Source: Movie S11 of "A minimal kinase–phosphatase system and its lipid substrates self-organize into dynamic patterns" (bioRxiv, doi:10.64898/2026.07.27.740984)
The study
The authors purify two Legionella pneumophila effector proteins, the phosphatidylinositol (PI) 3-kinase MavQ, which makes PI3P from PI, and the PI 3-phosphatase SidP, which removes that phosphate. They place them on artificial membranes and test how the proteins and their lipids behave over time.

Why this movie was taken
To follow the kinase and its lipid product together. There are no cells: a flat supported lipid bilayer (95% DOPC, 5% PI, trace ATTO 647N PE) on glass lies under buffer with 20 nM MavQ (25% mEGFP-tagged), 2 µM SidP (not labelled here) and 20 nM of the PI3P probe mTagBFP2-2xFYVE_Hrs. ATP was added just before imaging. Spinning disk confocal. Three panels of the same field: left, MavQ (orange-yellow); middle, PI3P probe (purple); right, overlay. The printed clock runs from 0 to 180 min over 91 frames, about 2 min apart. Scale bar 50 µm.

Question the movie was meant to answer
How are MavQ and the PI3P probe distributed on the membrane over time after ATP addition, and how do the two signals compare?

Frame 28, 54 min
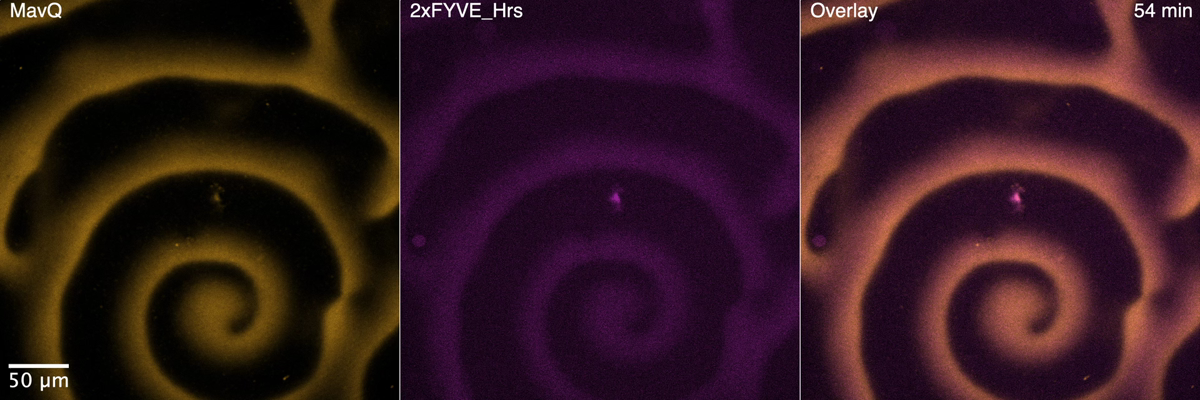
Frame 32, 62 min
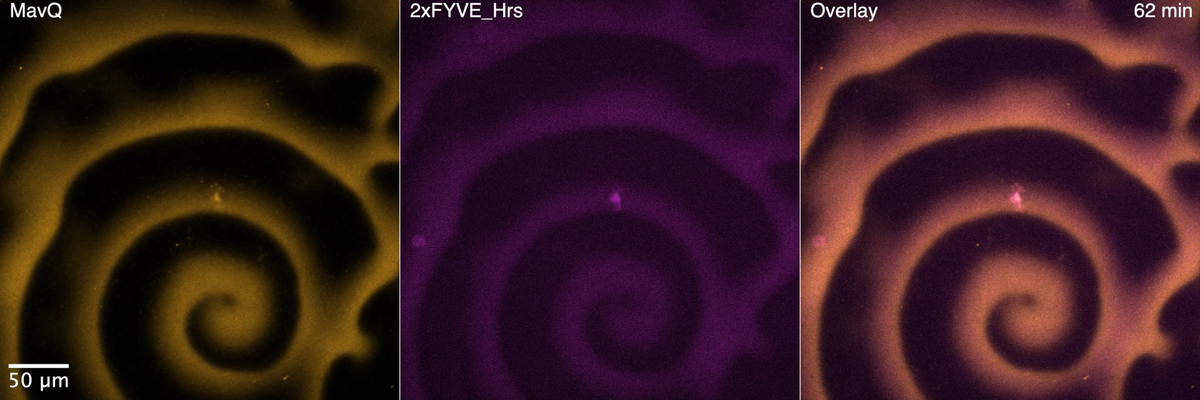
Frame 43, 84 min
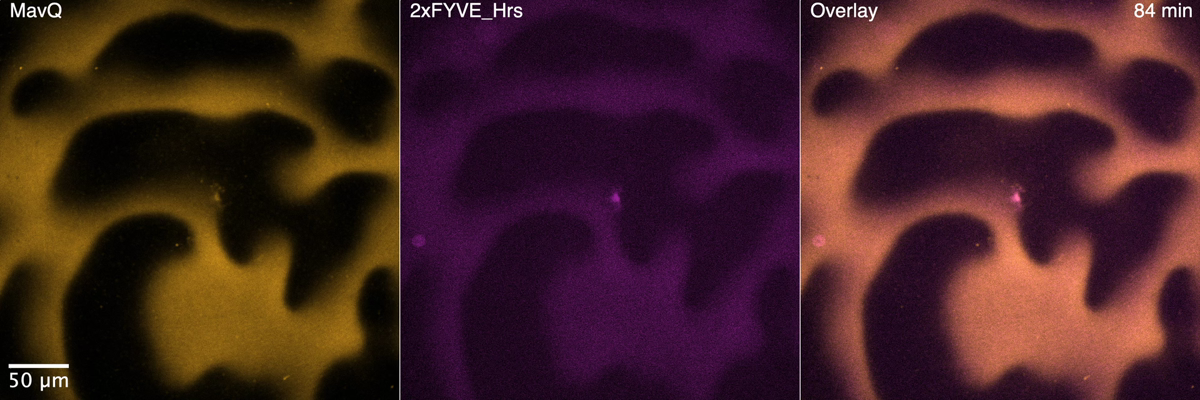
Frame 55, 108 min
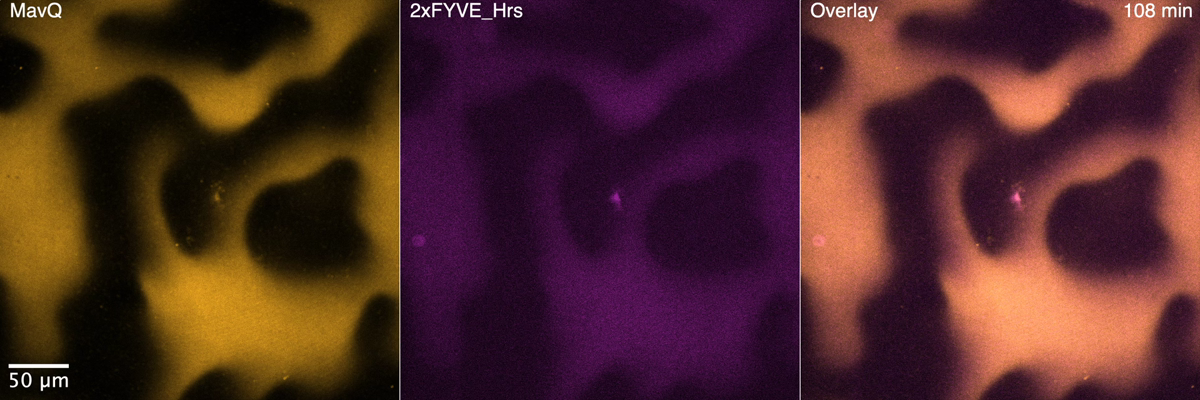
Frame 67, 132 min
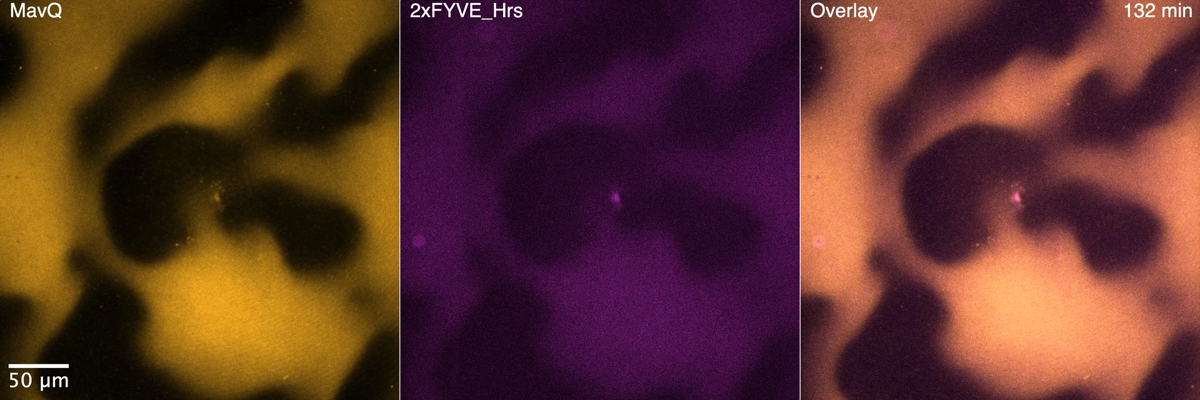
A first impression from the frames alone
The pattern inverts from kinase bands on bare membrane to travelling clearings in kinase-covered membrane. Seen: at 36 min narrow MavQ bands cross mostly bare bilayer; by 132-180 min most of the bilayer is covered and the moving objects are MavQ-poor clearings. Motion never stops and the rears still run at about 5 µm/min. Inference: a slow parameter (membrane-bound MavQ, SidP activity, PI pool, ATP/ADP) drifts and carries the circuit from excitation pulses toward a state where clearance is the rare event, perhaps nearing bistability. A purified two-enzyme system would then scan several dynamic regimes in one experiment.

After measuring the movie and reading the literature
Kinase waves give way to locked patches
In this one field, as a purified bacterial lipid kinase keeps building up on a flat membrane, patches of membrane stop cycling and stay covered, while travelling kinase waves go on, slower and less often, in the shrinking area between them.

The first reader saw sparse kinase bands early and a mostly covered membrane with dark moving objects late. The trend is real in this field. With a threshold reset in each frame, coverage rises from about a quarter to 0.5-0.6, the MavQ signal grows almost linearly for three hours, and the PI3P probe follows. A fixed brightness cut-off would overstate it.

Inversion of the travelling object is only partly right. Following each pixel shows the field dividing. Nearly all of it cycles for an hour. Then patches stop clearing: 2% of the field at 70 min, 25% at 100, about half at 160, or a third by a stricter test. Elsewhere waves continue. Deep inside that zone a spot is covered 27% of the time early and 32% late; over the whole zone the rise is larger, 26% to 41%. So the dark 'clearings' there are mainly gaps between bands, framed by patches that no longer move; enclosed ones are few. Rears slow from 5.7 to 3.2 µm/min, against the claimed 5, and the period lengthens from 16 to 20-22 min.

Locking recurs in S13, S14 and S6 at 20 nM, three of five movies, but not in S12 at the same nominal concentrations or in S3 at 10 nM. Waves persist widely beside locked patches in only two of four locking fields, S11 and S13. Covered time rises clearly in S13 and S14, which speaks against a general rule of unchanged waves. S13 ends almost inverted: dark clearings in a covered field.

The cause is untested. The likeliest, by inference, is slow loading of MavQ, pushing patches into the covered state known from high MavQ or low SidP. In S11 patches form where MavQ had dwelt longest, including the core of the one spiral, though uneven illumination may contribute. Loss of SidP activity or nucleotide drift would look much the same. Bistability is compatible but untested. Display drift, light damage and probe are poor explanations.

The source paper already says waves usually condense into quasi-stationary patterns and that uniform coating can follow transient patterns. It pictures covered membrane with holes (Figs. S2F, S4A) and, in its model, covered domains beside waves (Fig. 4A). Coexistence and switching of waves and stationary patterns is known for MinDE (PMC8155659). What remains is a quantified time course from one field: a modest refinement of a reported result.

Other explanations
1. SidP loses activity, or ATP/ADP drifts. For: slowing and longer period; 1 mM ATP, no regeneration mentioned in the passage read. Against: falling ATP alone should not favour continued MavQ gain. About 25%; SidP decay and MavQ loading cannot be separated here.
2. Condensation: MavQ, SidP and lipid coarsen into patches. For: the authors' wording, lipid co-transport at 1% PI, twofold brightening. Against: total MavQ rises, so not redistribution alone. About 12% as sole cause; may act with the main one.
3. Display, focus or background drift. For: a fixed cut-off inflates the trend, floor rises also in S12 without patches. Against: per-frame thresholds, probe channel and per-pixel cycling agree. Under 5% for locking itself.
4. Light damage or probe. Against: the dark-kept chamber in Fig. S2F (10 nM) shows covered membrane with holes; S14 has no probe and locks most. About 5%.
5. Nearing bistability: compatible with covered and cycling areas side by side; no hysteresis test exists, cannot tell.

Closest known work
PMC13483921, the source paper (found in searches 27, 29; its supplement PDF and figures opened): the same trend in words and pictures, and coexistence in the model; lacks time courses and the measured split.
PMC8155659, opened, nearest independent result: MinDE on flat bilayers gives travelling waves at low MinD/MinE and labyrinths and spots at higher MinD, which 'could also coexist or switch'. Same kind; differs in proteins and in that concentration is set, not drifting with time.
PMC6922632, opened: minimal MinDE variants with quasi-stationary patterns and coexisting, interconverting patterns.
PMC8617498 (opening only): competing lipid kinases and phosphatases, final composition, not waves.
Left as new: only numbers for this system, i.e. locked area against time, and slowing and lengthening period in S11.

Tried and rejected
Locked patches as pacemakers: kymographs show bands peeling off the lower patch, but late wave directions near the four patches are inward or mixed (outward 0.00, 0.10, 0.34, 0.12; inward 0.92, 0.60, 0.39, 0.77).
Haze from bright patches as sole cause of the raised floor: it is highest within 10 µm (45) but about 20 at 45-90 µm, and S12's floor doubles without patches.
Nearest-contour edge speed (4.9 to 1.2 µm/min): mixes static patch edges with moving ones.
Fixed-threshold coverage: inflated. The flat field taken from the movie is biased by dwell, so raw values are given beside it.
Constant covered time as a general rule: fails in S13 and S14.

